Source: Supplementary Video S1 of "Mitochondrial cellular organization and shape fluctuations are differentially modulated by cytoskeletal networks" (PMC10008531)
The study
The authors use an immortalised Xenopus laevis melanocyte (melanophore) line, whose large, thin cells give a nearly two-dimensional view. They ask how microtubules, F-actin and vimentin filaments affect the organisation, shape and movement of mitochondria, comparing control cells with cells in which one of these networks is perturbed.

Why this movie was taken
It is one of three two-colour movies used to track the sideways (transversal) motion of mitochondria and neighbouring microtubules at the same time. The text says this was done in control cells; the movie's own caption names no treatment. Green is EGFP-XTP, a Xenopus tau-like protein that labels microtubules; red is MitoTracker Deep Red FM, which labels mitochondria. Single-panel live confocal movie, 112 frames at 1.02 frames/s (about 109 s in all), pixel size 0.055 µm, so the 256-pixel field is about 14 µm wide. No clock or scale bar is printed.

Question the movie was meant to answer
How do individual mitochondria and the microtubules next to them move sideways over time, and are the two motions related or independent?

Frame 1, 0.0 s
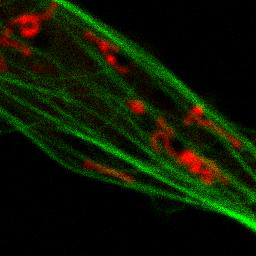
This is part of a Xenopus melanophore, probably a tapering arm, where microtubules form long tracks and mitochondria occupy the thin cytoplasm between them. EGFP-XTP shows thick, probably multi-microtubule bundles along both margins and through the interior, converging toward the narrower end, with fainter filaments between them. In animal cells generally, kinesin and dynein carry mitochondria along such tracks, while actin and vimentin also tether or confine them. Microtubules are themselves pushed and bent by motors and by forces from the surrounding network, so a mitochondrion could move sideways because its track carries it or because it jiggles independently. Tracking both together is meant to separate these possibilities.

The mitochondria start in varied mechanical states. A rod about 3 µm long lies straight beside the lower marginal bundle, and another follows the upper margin, both aligned as if guided by or attached to microtubules. Others are curled: a hook-shaped tubule leads into a compact cluster in the interior, and a loop sits in the wider region, suggesting slack or compressive forces. Overlapping signal along the rod and cluster shows proximity within optical resolution, not proven attachment. MitoTracker uptake generally depends on membrane potential, so these organelles were probably energised when loaded. One frame cannot yet reveal motion.

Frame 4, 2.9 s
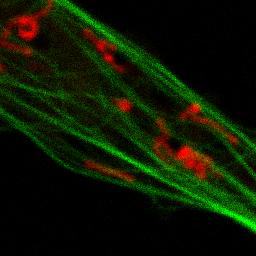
Microtubule strands in the interior are already sweeping sideways, and the nearest mitochondrion goes with them. The round mitochondrion travels about 0.7 µm in 2.9 s (roughly 0.23 µm/s): about 0.6 µm lengthwise toward the wider end and 0.3 µm sideways toward the lower margin. The EGFP-XTP strand just beside it shifts by nearly the same 0.3–0.4 µm sideways, while the thick interior bundle stays put. So the track, or the cytoplasm holding both, could carry the organelle sideways, while its lengthwise progress suggests motor pulling, perhaps by dynein if the wider end faces the cell body.

The hooked tubule bends tighter, its open curve closing into a compact loop by 2.0 s, consistent with compression or slack as the neighbouring strands close in. The adjoining cluster barely moves until the last second, then shifts by about 0.3 µm. By contrast, the straight rod and its neighbouring lower marginal bundle both stay nearly still, as expected if they are confined together. The upper bundle now resolves into separate strands, probably through small lateral or focal shifts of its microtubules, while the mitochondrion alongside moves only slightly.

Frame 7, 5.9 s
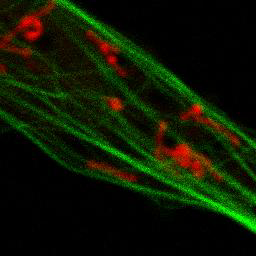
The round mitochondrion keeps its place beside a moving track. It covers about another 0.5 µm toward the wider end at a slightly slower 0.17 µm/s, and drifts a further 0.2 µm toward the lower margin. The strand next to it sinks about 0.2 µm in the same direction and parallel strands do likewise, so here the sideways motion looks shared between mitochondrion and microtubules rather than independent. A short tail points ahead of the organelle, suggesting that its lengthwise travel is pulled from the front, probably by a motor.

The hooked tubule relaxes: its compact loop opens into a straighter limb with a sharp corner, while the adjoining cluster shifts about 0.25 µm toward the wider end. This reversal within seconds suggests elastic bending under fluctuating forces rather than lasting remodelling.

The rod, the loop in the wider region and the mitochondria along the upper margin creep 0.1–0.2 µm the opposite way, possibly a small shared drift. The upper bundle's strands are less distinct again, so their earlier separation was probably a transient fluctuation or focus effect.

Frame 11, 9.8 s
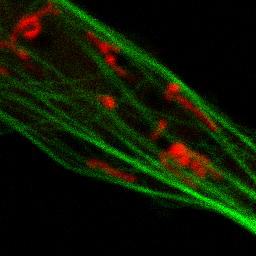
The mitochondrion lining the upper margin, nearly stationary until now, begins a directed run toward the wider end. Its leading end advances about 1.7 µm in 3.9 s, slowly at first (about 0.2 µm/s) and then, after 7.8 s, at 0.5–0.8 µm/s. The adjacent bundle keeps its position while the organelle slides parallel to it, as expected for motor transport along a fixed track; dynein is a candidate, but polarity is unknown. Its side limb folds into the blunt front as the straight tail follows, perhaps because drag or tethering resists the pull.

The hooked tubule separates by 6.9 s, exactly where its sharp corner had been, and the gap persists. This may be fission, but a thin connection leaving focus or two overlapping mitochondria parting would look similar. The freed limb tilts, while the cluster-side remnant curls and shows a long tail running under the cluster, either extended along the EGFP-XTP-rich interior or newly in focus.

The interior strands go on sinking by about 0.2 µm toward the lower margin, and the round mitochondrion, slowed to about 0.1 µm/s, drifts that way with them. Lengthwise transport, by contrast, remains organelle-specific.

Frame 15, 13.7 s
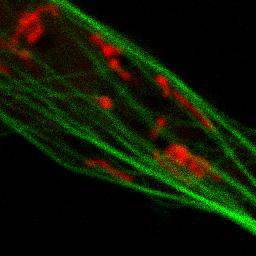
The upper-margin mitochondrion's run loses its drive. Its leading end advances about 0.5 µm in the first second, roughly 0.2 µm in the next, then stalls from 11.8 s, while the marginal bundle holds its position. As the front pulls ahead, the blunt fold opens into an angled limb and the tail follows only about 0.3 µm, which suggests stretching between a motor-pulled front and a dragging or tethered rear. The junction between them thins and looks broken at 13.7 s; this may be constriction or a shift in focus, so fission is unproven.

The beaded mitochondrion farther along the same margin shifts about 0.3 µm the opposite way, toward the narrower end, as expected if organelles respond to separate local forces. The round mitochondrion nearly stops (about 0.05 µm/s).

The lower rod kinks at its end toward the wider region in the last second, without a matching bend in its neighbouring bundle, so their earlier shared stillness did not mean rigid coupling. The hooked limb's gap from the cluster persists.

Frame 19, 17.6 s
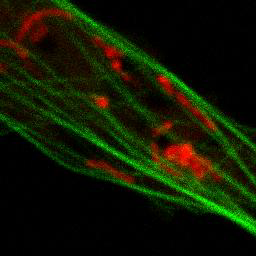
The mitochondrial loop in the wider region extends as its MitoTracker signal starts to fall. Its free end reaches about 0.7 µm toward the upper marginal bundle and the narrower end at a steady 0.2 µm/s, and the coil draws out into a thinner arc. A motor probably pulls this tip, drawing out slack; the neighbouring bundle barely moves. This run opposes the earlier one, so transport is bidirectional within this arm. From about 14 s the loop loses more than a quarter of its brightness while diffuse MitoTracker signal rises throughout the cytoplasm, without a matching change in EGFP-XTP. Dye leaking from mitochondria, as when membrane potential falls, fits this better than defocus or bleaching alone.

The upper-margin mitochondrion's angled limb swings into line with its tail and the gap closes, so the apparent break was more likely constriction or defocus than completed fission. The lower rod's kink persists to 15.7 s, then straightens without matching motion in its bundle, consistent with elastic bending.

The separated hooked limb pivots, its outer end swinging about 0.4 µm, while the curved remnant beside the cluster lengthens up toward the limb's foot. The interior strands and the round mitochondrion have both nearly stopped drifting sideways.

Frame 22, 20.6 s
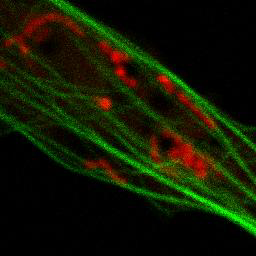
The mitochondrial loop keeps being drawn out, and faster. Its free end advances about 1.1 µm toward the narrower end (roughly 0.4 µm/s) while the coil straightens, and the upper marginal bundle holds its place. Sustained progress favours motor pulling over recoil of stored slack. MitoTracker loss spreads: the loop dims further and the cluster begins to fade, while the beaded mitochondrion briefly brightens at 19.6 s. Diffuse dye keeps rising in the cytoplasm.

The lower rod buckles again. Its end toward the narrow region slides back about 0.4 µm while the opposite end moves much less, so a kink sharpens without a matching bend in the adjacent bundle. Uneven pulling along one organelle would explain this sideways bulge.

The separated hooked limb and the curved remnant meet end to end at 18.6–19.6 s, forming one C-shaped tubule around a dark space. By 20.6 s they have parted: the short limb lies along a nearby strand and against the cluster, while the long curved one stays apart. Such rapid exchange of contacts leaves fission, fusion and simple overlap all possible.

The beaded mitochondrion shifts about 0.3 µm and the round one about 0.2 µm toward the narrower end, a reversal for the latter. The upper-margin mitochondrion stays parked; its junction thins again, so that gap fluctuates.

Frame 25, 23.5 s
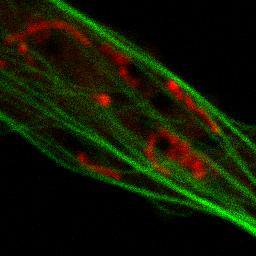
The upper-margin mitochondrion leaves its parked state and reverses. Its blunt end and thin tail both shift toward the narrower end, by about 0.5 µm at a steady 0.2 µm/s, while the neighbouring bundle holds its place. A motor of opposite polarity may have taken over, since mitochondria generally carry both kinesin and dynein, although recoil of a stretched tether could contribute. Its thinned junction fills in, then thins again, so it remains one connected organelle.

The drawn-out loop is still extending, now at about 0.2 µm/s, and its crest drops about 0.4 µm inward as the arc flattens. Tension along the organelle would produce this sideways motion without any track displacement.

The lower rod's kink migrates to its end near the wider region, leaving the rest straight along the lower marginal bundle, and the rod then slides about 0.4 µm that way.

The short limb stays on the cluster while the long curved one bows around the dark space, its lower part lying along an EGFP-XTP-rich strand; a narrow gap separates their upper ends. The beaded mitochondrion abruptly loses nearly half its MitoTracker signal after its brief brightening, in step with the dye spreading through the cytoplasm, so depolarisation and dye release are likely.

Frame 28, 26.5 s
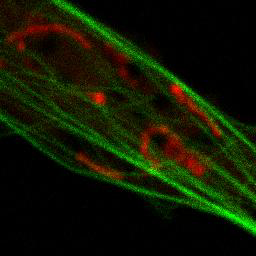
The long curved limb draws back toward the wider end and joins the short limb on the cluster in one arch around the dark space. Its lower end retracts about 0.8 µm while the cluster's far end stays nearly put. The gap closes by 24.5 s and remains closed, so a persistent thin connection, re-fusion or close overlap is possible. The thick interior bundle moves much less, so the retreat probably reflects pulling along a strand or elastic recoil.

The drawn-out loop stalls: its tip gains almost nothing and its crest sinks about 0.2 µm. The upper-margin mitochondrion continues toward the narrower end at about 0.1 µm/s, half its earlier speed, its thinned junction now filled in. The round mitochondrion creeps 0.3 µm toward the wider end. The beaded mitochondrion goes on losing MitoTracker signal and is now the faintest of its neighbours, whereas the round one and the rod have lost none; loss organelle by organelle argues against uniform bleaching.

The lower rod loses its kink by 24.5 s as it slides toward the wider end, then slips partly back. Its marginal bundle shows no matching movement, again suggesting loose confinement rather than rigid attachment.

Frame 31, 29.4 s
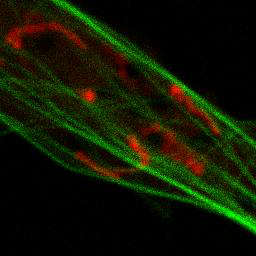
The curved limb breaks away from the arch. The arch stays joined, though dim, until 28.4 s; by 29.4 s a gap has opened at its crest and the freed limb lies about 0.5 µm nearer the wider end, leaving a short stub on the cluster. The cluster's far end holds still. The earlier gaps closed again, so thinning, defocus or parting of two overlapping mitochondria cannot be told from fission.

The freed limb's foot now crosses the thick interior bundle. From it a thin MitoTracker-positive thread reaches the lower rod, along a faint crossing EGFP-XTP strand visible before the thread appeared. A narrow mitochondrial tubule is probably being pulled along this crossing microtubule, or is entering focus, and could account for the limb's departure. The rod's main body barely moves.

The round mitochondrion resumes steady travel toward the wider end, about 0.5 µm at 0.18 µm/s. The drawn-out loop's tip slips back about 0.3 µm in the last second, suggesting recoil as pulling weakens. The upper-margin mitochondrion's blunt end flares near 27.5 s, then dims sharply, repeating the brighten-then-fade sequence of the beaded one. A brief rise before loss would fit concentrated dye becoming less self-quenched as it escapes.

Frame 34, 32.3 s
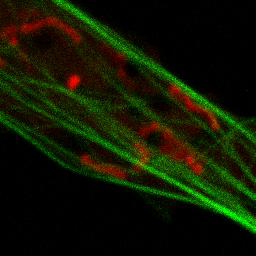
The round mitochondrion makes its fastest run yet, about 1.0 µm toward the wider end at a steady 0.35 µm/s, roughly twice its previous speed. It moves almost parallel to the arm with only about 0.1 µm of sideways shift, so motor transport is likelier than carriage by the track. Cytoplasmic flow seems unlikely, because the lower rod slides 0.4–0.5 µm the opposite way while its end toward the wider region kinks.

The thin thread beside the rod fades by 31.4 s, leaving a spot just across the interior bundle from the freed limb's foot. Meanwhile the limb's outer end draws in about 0.4–0.5 µm toward that crossing and the limb dims. The limb may be sliding across the bundle, with the thread part of it rather than of the rod, though a focus change could contribute.

The drawn-out loop recoils further: its tip slips back about 0.4 µm, and its crest rises about 0.3 µm toward the upper margin, as though tension has been released; the bundle there shows no comparable shift. Farther toward the narrow end, however, the upper marginal bundle begins to bow outward by about 0.1 µm, and the tail of the mitochondrion lying against it moves outward too, a first sign of shared sideways motion at this margin.

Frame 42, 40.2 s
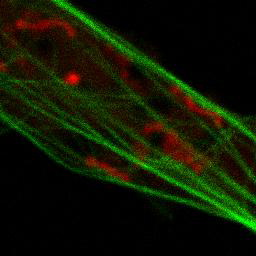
The upper marginal bundle bows outward and carries the mitochondrion beside it. Beside the organelle's tail the bundle moves about 0.1–0.2 µm toward the cell edge and the mitochondrion about 0.2–0.3 µm, and their positions then vary together; near the wider end the same bundle hardly shifts. Attachment, or a shared push from the surrounding network, could couple them. Transport elsewhere gives way to jiggling. The round mitochondrion drifts about 0.5 µm further toward the wider end by 35.3 s, swings back by 37.2 s, and finishes about 0.3 µm beyond its start, as expected if driving motors detach or oppose each other.

The drawn-out loop's tip recoils another 0.4–0.5 µm and its smooth arch becomes a shallow wave, consistent with slack buckling, while the bundle beside it stays straight. The lower rod loses its kink and straightens, then slides about 0.3 µm toward the narrower end.

A bright spot at the cluster's far end flares near 34 s and then fades, as other mitochondria have done, supporting stepwise dye release. Strands of the interior bundle become distinct farther toward the narrower end by 39.2 s, probably through small lateral separation or focus. The freed limb fades without visible transfer across the bundle, so my sliding-across interpretation is weaker than defocus or dye loss.

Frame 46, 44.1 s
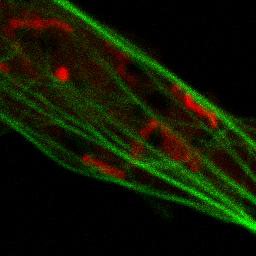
Pulling resumes on the round mitochondrion after its oscillation. It runs about 0.6 µm toward the wider end, fastest between 41.2 and 42.1 s (about 0.3 µm/s), and has stopped by 44.1 s. Such start-stop bursts fit intermittent motor engagement.

The lower rod, cluster and beaded mitochondrion shift the same way by only 0.2–0.3 µm, possibly a small shared drift. Bundles holding their place argues against sideways carriage, but straight bundles could slide lengthwise unseen.

The drawn-out loop keeps its slack wave until 43.1 s, then flattens within a second as its far end slips toward the wider end and its tip swings about 0.3 µm toward the upper margin. Tension has probably returned, and the marginal bundle beside it makes no matching sideways move. Farther along, the outward-bowed part of that bundle still has the upper-margin mitochondrion pressed along it; the organelle flares abruptly at 44.1 s, probably the start of dye release.

The stub on the cluster pivots toward the dim remnant of the freed limb, but a gap remains, so it does not show that the two are one continuous mitochondrion.

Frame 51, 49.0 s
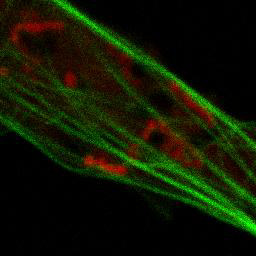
Several mitochondria now lose or shift their MitoTracker signal within seconds. The round mitochondrion, bright until 45 s, drops to about half its brightness by 49.0 s; the upper-margin one fades after its flare, and the lower rod suddenly brightens at 47–49 s. The different timing in organelles a few micrometres apart points to separate losses of membrane potential, perhaps provoked by imaging light, rather than uniform bleaching. In other cells, laser light on a potential-sensitive dye makes mitochondria release it (PMC9146742).

Motion is mostly reversal and relaxation. As it dims, the round mitochondrion turns back toward the narrower end: about 0.25 µm in the first second, then a slow creep to roughly 0.5 µm in all. Recoil or a brief opposing motor would fit. The drawn-out loop shortens as its tip slips about 0.5 µm toward the wider end, while its far end curls downward again from 46.1 s, as if pulling has lapsed.

The upper marginal bundle relaxes inward by 0.1–0.2 µm and the mitochondrion beside it moves inward with it by about 0.2 µm, straightening by 48.0 s; here organelle and track again move together. The lower rod gains a shallow step without an equal bend in its bundle.

The stub pivots upright and its arch to the cluster fills in, while the freed limb's remnant drifts away toward the wider end.

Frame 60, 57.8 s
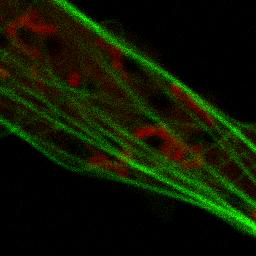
The mitochondria are mostly being reshaped where they lie, with long-range transport nearly paused and dye loss continuing. The lower rod, after flaring at 49.0 s, falls to half that brightness by about 55 s, and the round mitochondrion settles at its low level. The rod's flare and drop repeat the sequence of the others, so dye release is likelier than simple defocus. The round mitochondrion ends only about 0.2 µm from where it began, so no net pull dominates. The drawn-out loop keeps recoiling: its tip slips roughly 0.5 µm toward the wider end and a peaked kink forms, as expected of an elastic tubule taking up slack.

The hook's stub swings outward, mainly after 54.9 s, turning its steep arch into a flatter one whose tip lies about 0.5 µm nearer the wider end, still joined to the cluster. A small ring appears at the cluster's other end, through curling or entry into focus. The freed limb comes to lie against the rod's end.

At 56–58 s a small dome with a faint EGFP-XTP rim pushes out beyond the upper marginal bundle, probably a bleb: membrane lifted off its cortex by internal pressure, though neither was labelled. The bundle across its base does not bend. Interior microtubule strands blur together, but no mitochondrion clearly follows them sideways.

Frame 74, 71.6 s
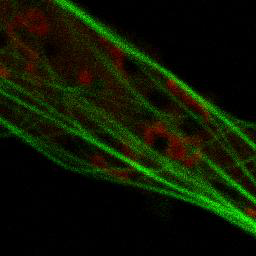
The upper-margin bleb grows and collapses. It is about 1.5 µm wide at 59–62 s, shrinks from 62.7 s and is gone by 65.7 s, the rise and fall expected if a new cortex forms and pulls the membrane back; the marginal bundle beneath stays straight.

Mitochondria keep bending in place. The round mitochondrion moves about 0.4 µm toward the narrower end, mostly by 62.7 s, and about 0.5 µm sideways toward the upper margin, while the strand beyond it shifts only 0.1–0.2 µm, so this sideways motion is largely its own. A mitochondrion that entered from the narrow end near 58 s creeps farther in. The straight upper-margin mitochondrion slides about 0.35 µm toward the wider end, parallel to its bundle.

The hook's stub curls inward from 62.7 s, tightening round a dark space that excludes both labels, possibly a melanosome or vesicle. The drawn-out loop loses more MitoTracker signal by about 62 s, and its tip curls into a ring roughly 1 µm across by about 70 s; recoil or swelling after depolarisation could both contribute. The freed limb and the lower rod come to form one continuous J-shaped outline from about 69 s.

The strand beyond the cluster shifts 0.2–0.3 µm toward the upper margin after 60 s. The cluster end beside it moves about 0.1 µm the same way, so weak local coupling remains possible.

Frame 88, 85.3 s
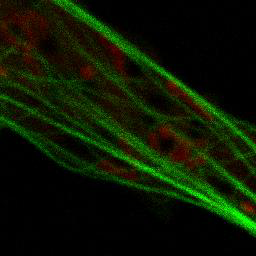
Microtubules show clear sideways bending again, but the mitochondria do not simply follow. The strand beyond the round mitochondrion bows inward by about 0.5 µm between 75 and 86 s, and the thick interior bundle drifts about 0.1–0.2 µm toward the lower margin at its wider end. The round mitochondrion moves about 0.5 µm toward the narrower end by 78.4 s, slips about 0.2 µm toward the lower margin, then reverses toward the wider end and back toward the upper margin by about 0.2 µm while the strand is still bowing inward; the two motions are only partly alike.

The hook, its enclosed dark space and the cluster shift together by about 0.3 µm toward the narrower end, mostly between 73.5 and 78.4 s. Their coordinated motion suggests mechanical linkage, possibly to the enclosed organelle.

The lower rod remains drawn out toward the freed limb in a J shape until about 83 s, then straightens and slides about 0.5 µm toward the narrower end, probably under renewed pulling. The compact ring in the wider region opens into a broader loop, again a local elastic change.

On the lower margin a faint protrusion, present as a blur since the start, rounds into a rimmed dome at 81–83 s and fades again by 85.3 s. It may be a short-lived bleb at a weak cortical site, or the blur passing through focus.

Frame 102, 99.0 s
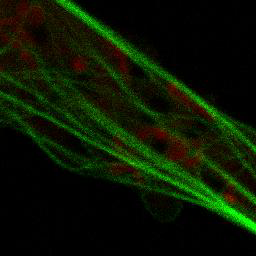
The lower margin now balloons outward in a lasting bleb: internal pressure probably pushes out membrane that has loosened from the actin cortex, though neither was labelled. It grows at the same site as the brief dome of 81–83 s, mostly between 90.2 and 92.2 s, into a dome about 2 µm wide. The marginal microtubule bundle stays across its base without bending in, and no distinct mitochondrion enters. Repeated blebbing on both margins may reflect a stressed or weakened cortex.

In the same two seconds, the mitochondrion near the narrow end starts a run of about 1.2 µm toward the wider end (0.3–0.5 µm/s, over by 94.1 s), and the hook's limb swings outward, flattening it into an arch. Pressure-driven flow could contribute, but the stop while the dome persists also fits a brief motor pull.

Microtubules move sideways separately: marginal strands near the wider end spread apart, and the bowed strand beyond the round mitochondrion springs back about 0.4 µm toward the upper margin. The round mitochondrion creeps 0.6 µm almost purely lengthwise, independent of that recovery.

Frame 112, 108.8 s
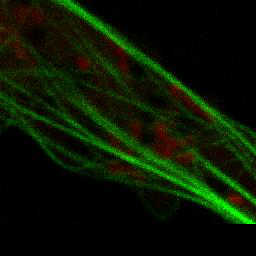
The hook, its enclosed dark space and the cluster are drawn toward the wider end, again moving together as if mechanically linked. The cluster shifts about 0.7 µm at a fairly steady 0.07 µm/s, while the neighbouring interior bundle shows no matching sideways displacement. Slow motor pulling or strain in the surrounding network could drive this. The dark space travels slightly farther, and by 103.9 s the arch has opened at its crest; a vesicle or melanosome may be pushing through, although this joint has faded and refilled before, so fission remains unproven.

The bleb stops expanding at about 102 s and then draws in by 0.2–0.3 µm, possibly as new cortex assembles. The mitochondrion near the narrow end reverses by about 0.4 µm, mostly after 104 s, while the round one nearly parks.

The bowed strand beyond the round mitochondrion gives way to a differently angled one by 108.8 s, so a focus change is likely. Overall, sideways motions are mostly local to each mitochondrion, with only occasional hints of weak coupling to microtubules.

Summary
In this melanophore arm, thick marginal and interior bundles act as fairly stable tracks, thinner strands sweep and bend between them, and mitochondria behave as flexible bodies that are pulled, stalled and bent. Runs went both ways. The round mitochondrion set off at once, the upper-margin one ran toward the wider end at 6–12 s and reversed at 20–26 s, and the loop extended toward the narrower end from 14 to 23 s. Speeds of 0.2–0.8 µm/s with stops and reversals suggest kinesin and dynein competing, though motors were not imaged. When pulling lapsed, tubules recoiled and buckled, as the loop did at 28–58 s. The hooked tubule parted at 6.9 s, its pieces formed an arch at 24.5–28.4 s, and a limb then left toward the rod along a crossing microtubule without visibly rejoining; fission is possible but unproven. From about 14 s, mitochondria lost MitoTracker one by one, often after a brief flare, while diffuse signal in the cytoplasm roughly doubled, so depolarisation with dye release is likely, with bleaching added later. Blebs rose and fell on the upper margin at 56–65 s, briefly domed the lower margin at 81–83 s, and swelled there again from 91 s, shrinking after about 102 s.

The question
The movie shows both shared and independent sideways motion. In the first 15 s, interior strands swept 0.5–0.9 µm toward the lower margin and the round mitochondrion kept pace beside them while running lengthwise. At 29–47 s the upper marginal bundle bowed outward by about 0.2 µm and relaxed, and the tail of the mitochondrion against it moved out and back in step (correlation about 0.8–0.9 near the tail over 20–60 s). Independence was also clear: the rod kinked and straightened at 13–18, 18–26 and 30–40 s without equal bends in its bundle, the loop's crest sank and rose at 21–32 s beside a steady bundle, and at 58–72 s the round mitochondrion moved 0.5 µm sideways while the strand beyond it moved much less. So the network carries nearby mitochondria when strands move, and local forces bend them besides. Only a few pairs could be followed, co-motion does not prove attachment, and focus changes and bundles hiding single microtubules limit certainty. The cut-off edge at 108.8 s is probably an unfinished last scan, since the last frame of another movie from the study is cut too.

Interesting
First, MitoTracker left the mitochondria in steps: loop from 14 s, beaded mitochondrion at 20–28 s, round one at 45–53 s, rod at 49–57 s. EGFP-XTP stayed constant, so focus or uniform bleaching cannot explain it. Another movie at the same magnification shows similar flares, losses and diffuse rise; a wider-field control dims without that early rise. Imaging light may depolarise the organelles, as laser light does with another dye in heart cells (PMC9146742), and red mitochondrial dyes cause phototoxic shape changes in fibroblasts (PMC11853634). Confidence is high for the stepwise loss, moderate for its cause. A lower light dose, a matrix fluorescent protein and an antioxidant would test it; later motility should be read with this in mind.

Second, blebs rose on both margins beside marginal bundles that did not bend, the lower one where a faint protrusion was visible at 0 s. The cortex may be weak there, or light-stressed. Confidence is high for the swellings, low for the cause. Membrane and F-actin markers, myosin inhibition and a dimmer laser would test it.

Third, the hook, its cluster and an unlabelled dark space moved together at 73–78 and 99–109 s. A melanosome or vesicle may be tethered to the mitochondrion. Confidence is moderate for joint motion, low for identity. Transmitted light, organelle markers and cutting the hook with a laser would test it.

